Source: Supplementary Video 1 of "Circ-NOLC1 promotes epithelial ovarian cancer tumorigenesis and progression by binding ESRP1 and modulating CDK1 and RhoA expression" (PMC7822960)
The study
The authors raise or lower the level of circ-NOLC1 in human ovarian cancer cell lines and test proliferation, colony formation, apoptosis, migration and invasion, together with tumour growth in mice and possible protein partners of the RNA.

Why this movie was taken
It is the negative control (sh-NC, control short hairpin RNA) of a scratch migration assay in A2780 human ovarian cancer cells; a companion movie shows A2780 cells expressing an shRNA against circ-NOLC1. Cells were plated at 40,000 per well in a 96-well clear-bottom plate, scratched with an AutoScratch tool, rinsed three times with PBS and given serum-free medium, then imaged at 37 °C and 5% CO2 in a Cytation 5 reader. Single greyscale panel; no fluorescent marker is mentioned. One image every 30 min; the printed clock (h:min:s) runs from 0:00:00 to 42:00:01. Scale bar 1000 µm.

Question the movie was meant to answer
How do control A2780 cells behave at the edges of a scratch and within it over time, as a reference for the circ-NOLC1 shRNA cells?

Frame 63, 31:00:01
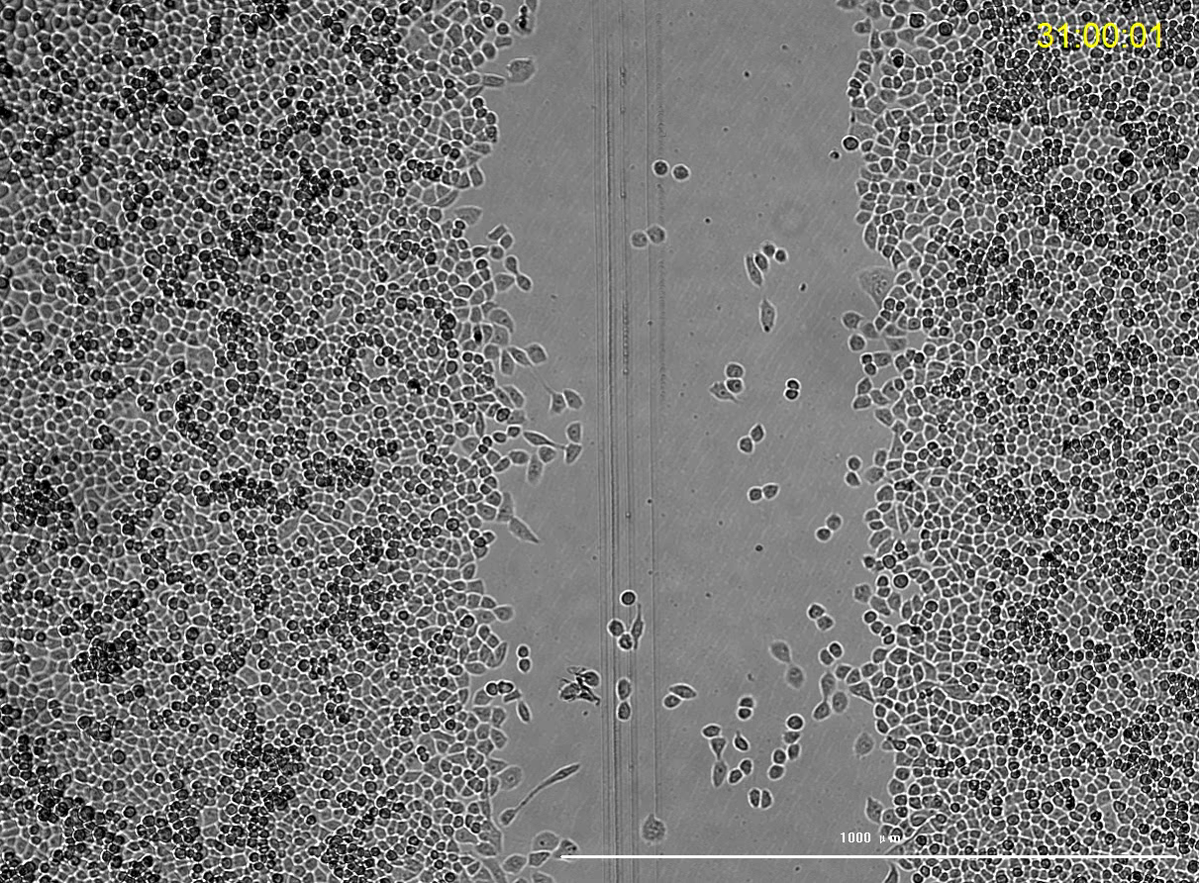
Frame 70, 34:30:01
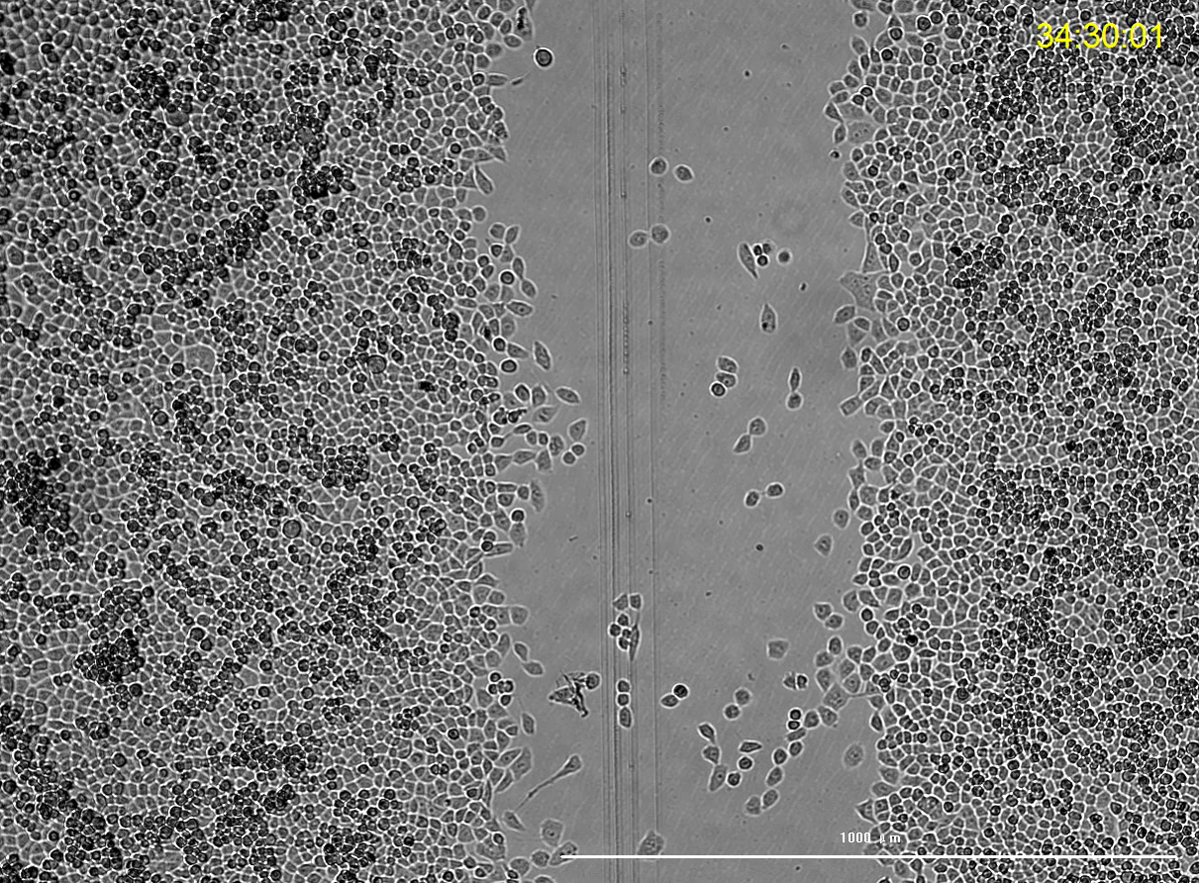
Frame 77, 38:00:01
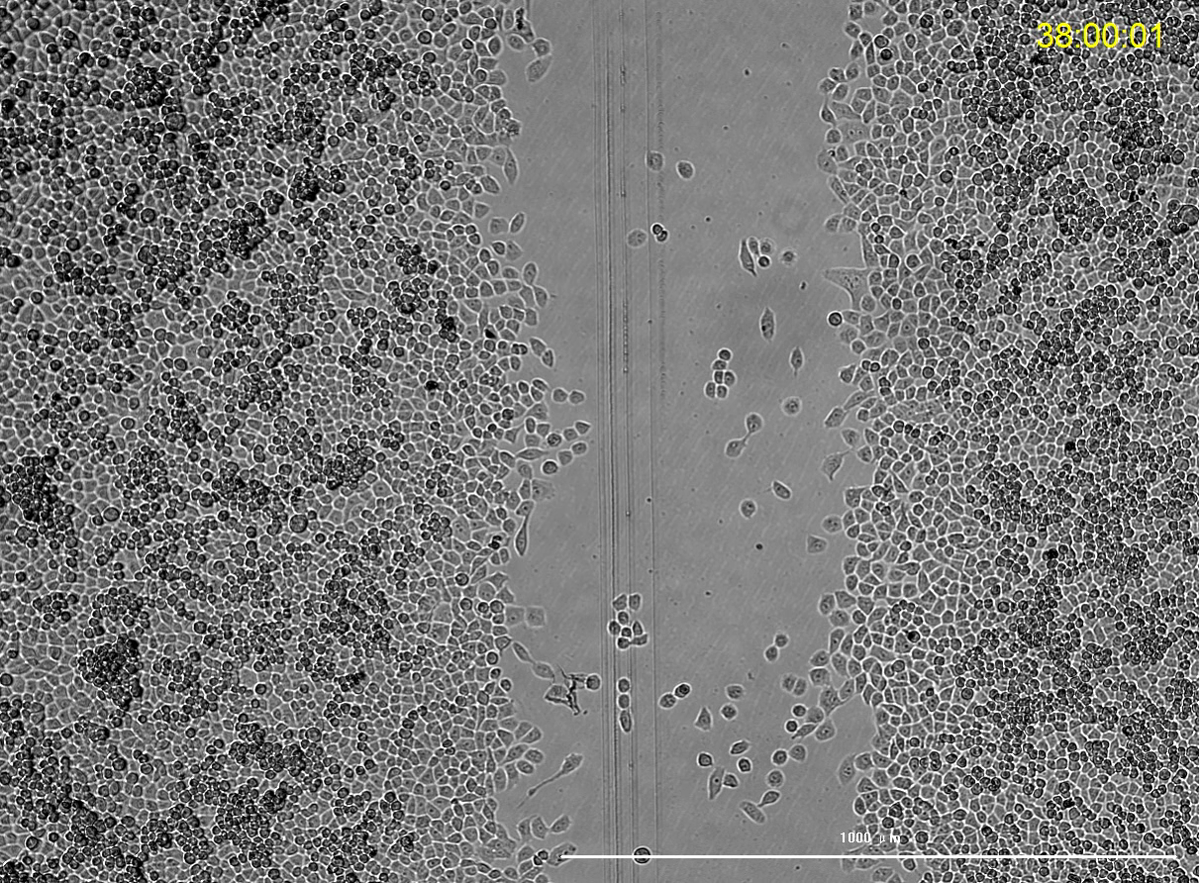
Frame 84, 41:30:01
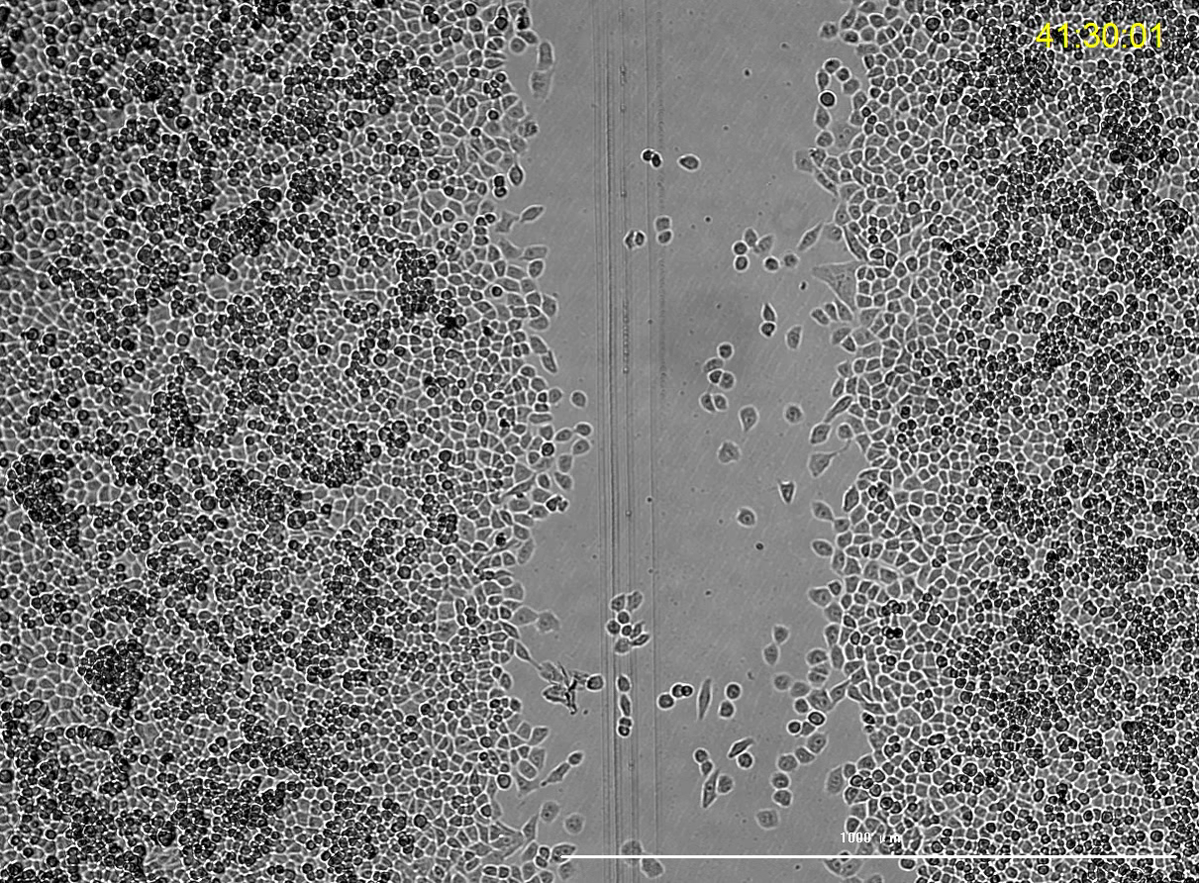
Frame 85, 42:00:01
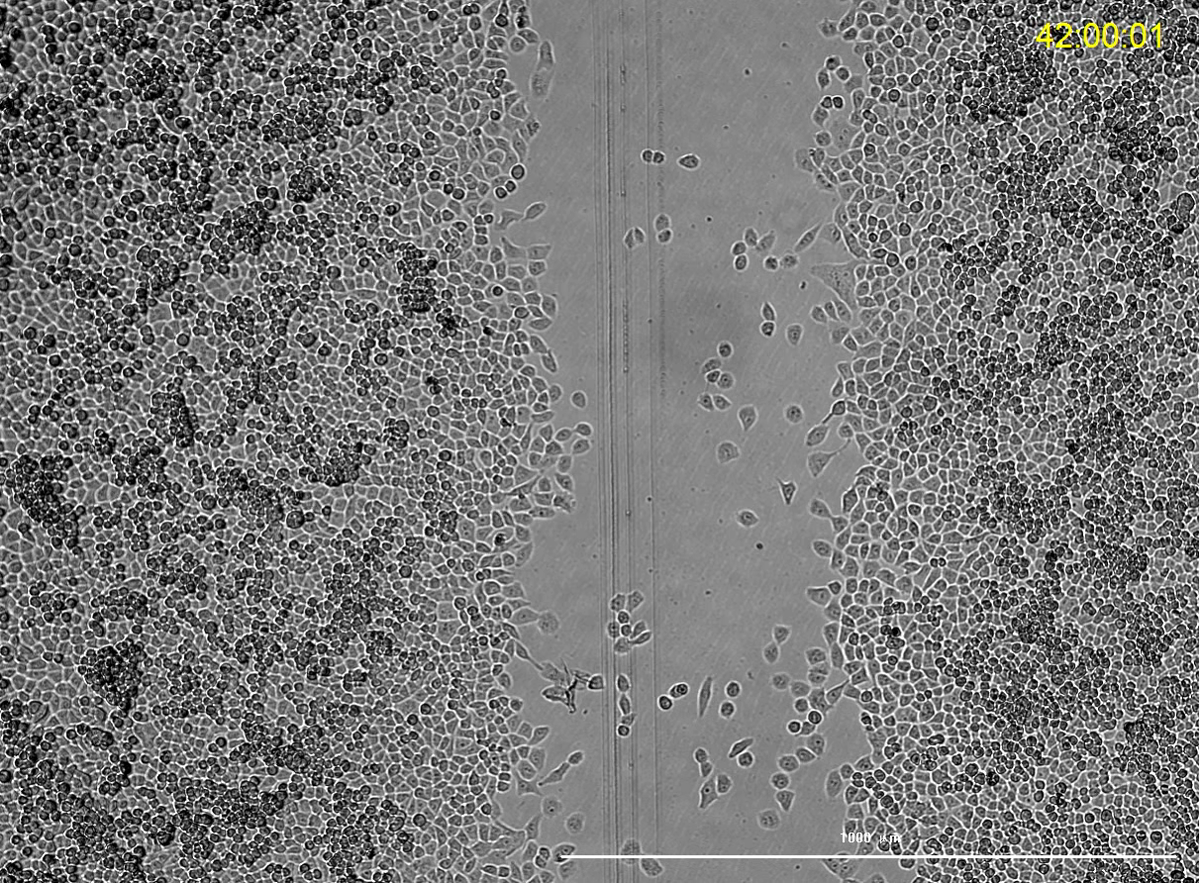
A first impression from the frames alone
Round-cell clumps largely stop near the original scratch edge; new territory is colonised as a flat, clump-poor layer. Seen: late in the movie dark clumps cover the interiors of both sheets but are scarce in a paler strip of roughly 150-200 µm behind each margin, where polygonal cells look flatter and larger. The inner edge of this strip lies near where each wound margin began. Inference: free space may relieve the density that drives cells upward, making a density-dependent transition from monolayer to multilayer; alternatively, the young strip has simply had no time to build up a layer, or scratching and rinsing removed loose cells near the edge. The pattern on both sides makes a local illumination effect less likely.

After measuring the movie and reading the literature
Cancer cells clump behind the wound edge
In a scratched sheet of ovarian cancer cells, long-lasting clumps of rounded cells build up in the interior, while the strip moving into the wound stays flat and nearly clump-free; whether crowding or simply the age of the cell layer causes this could not be decided.

When A2780 ovarian cancer cells are scratched and filmed for 42 h, dark rounded cells gather into clumps in the interior of both sheets, while a paler strip behind each margin stays almost free of them.

What could not be shown comes first. The cause is undecided. There is no unscratched or migration-blocked well, no z-stack and no death marker. When round cells are left out of the count, interior density does not predict where clumps grow next: the correlation is negative in 5 of 5 time windows over 91 tiles. That goes against a simple crowding rule, though clumps may bias the count.

The pattern itself is real. At 39-42 h the dark-cell signal is 0.02-0.03 just outside the original scratch line and 0.19-0.21 at 100-200 um inside, in 25 of 26 row blocks. It is at most faint at the start, so rinsing does not explain it, and it has opposite orientation on the two sides, which argues against lighting. Clump maps still correlate 0.57-0.73 after 7 h, so these are not passing mitoses. The knockdown well repeats the gradient later and more weakly, in 23 of 26 blocks.

The boundary lies on average 60-80 um inside the original edge and stays there from about 16 to 40 h while the margin advances about 175 um. It is not a sharp line: 20 of 26 row blocks in the main movie fall within 0-150 um inside, and only 6 of 13 on the left of the knockdown movie. Tissue near the edge moves 50-60 um, tissue 200 um inside hardly at all, so clumps sit on nearly static ground and the strip is the part that spreads.

Age explains much of the contrast. Counted from when each band became crowded, the difference between the edge band and 100-150 um inside falls to about 1.4-1.7-fold. The overall link between clumps and density (rank correlation 0.86) includes the round cells themselves and mixes time with position; at equal uncorrected density above 2400 per mm2 the interior still carries more clumps. Masked density is not lower just inside the edge. Layer age and density relief remain about equally likely.

The paper uses these movies only for a migration index, with no strip or clump reported in what I read. Patchy, density-linked stratification is known in MDCK layers. What is left is its geometry in two A2780 wells, an expected case of a known behaviour.

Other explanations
1. Age of the layer alone (about 40%). For: time-matched comparison removes most of the difference; time has rank weight 0.36 (main) and 0.40 (knockdown). Against: a residual deficit of about 1.4-1.7-fold remains at 16 h on both sides of the main movie, from only two bands per side.
2. Density relief by spreading (about 40%). For: outward flow fades where clumps begin; all-band correlation. Against: tile test negative in all 5 windows; masked density is not lower just inside the edge.
3. Edge proximity acting beyond age and density (about 10%). For: residual above and position weight 0.39 (main), 0.17 (knockdown). Against: undercounting inside clumps could produce it.
4. Scratching or rinsing removed loose cells (about 2%). Against: little deficit at 0-3 h; right-hand dark signal reaches the original edge at 8 h and is about 20 um inside at 12 h.
5. Lighting, focus or display (about 3%). Against: both sides, three thresholds, second well, individual cells resolved. For: frame contrast varies, left border is darker.
6. Mitotic rounding: clumps persist for hours.
7. Dying cells in serum-free medium (about 5%): not testable; Fig. 4C reports low apoptosis in sh-NC under other conditions.

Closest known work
Nearest, PMC13768340 (opened in part): MDCK monolayers stratify by nucleation and growth of dispersed domains; stratification ratio rises with planar cell density in a sigmoid way and aphidicolin suppresses both. Same: patchy, gradual layering in a filling sheet. Different: MDCK, 3D imaging, causal test; the passages read describe no wound strip. What is left as new: only the geometry in A2780 scratch wells (2 wells), a clump-poor strip whose inner limit lies on average near the original wound line.
PMC10092640 (opened in part): layer architecture in MDCK correlates with density and varies across a well; no wound in the passages read.
PMC11378474 (opened in part): theory review of extrusion from overcrowded regions and uneven packing in expanding monolayers.
PMC12571905, PMC7619646 (search abstracts only): crowding triggers live-cell extrusion.
PMC6137025 (opened by keyword, no match; abstract): ovarian cancer cells shed multicellular clusters in 3D models and animals.
PMC4506581, PMC4208362 (search openings only): scratch closure separated into motility and proliferation.

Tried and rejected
My first draft gave crowding about 70%; the added non-circular test went against it and the claim is withdrawn. Row-wise margin detection was fooled by scratch grooves and late stray cells (current-margin distances after about 33 h unreliable on the left); replaced by column occupancy. A wide-kernel cell counter undercounted crowded areas; the h-minima counter still undercounts in clumps, and the masked version may be biased low near them. A dense optical-flow run returned nothing; replaced by PIV with static grooves as drift check (2-3 px), which may underestimate front motion. Cell area was not segmented. Output for the knockdown movie's right side and its interior tiles was cut off in a check and is not used.

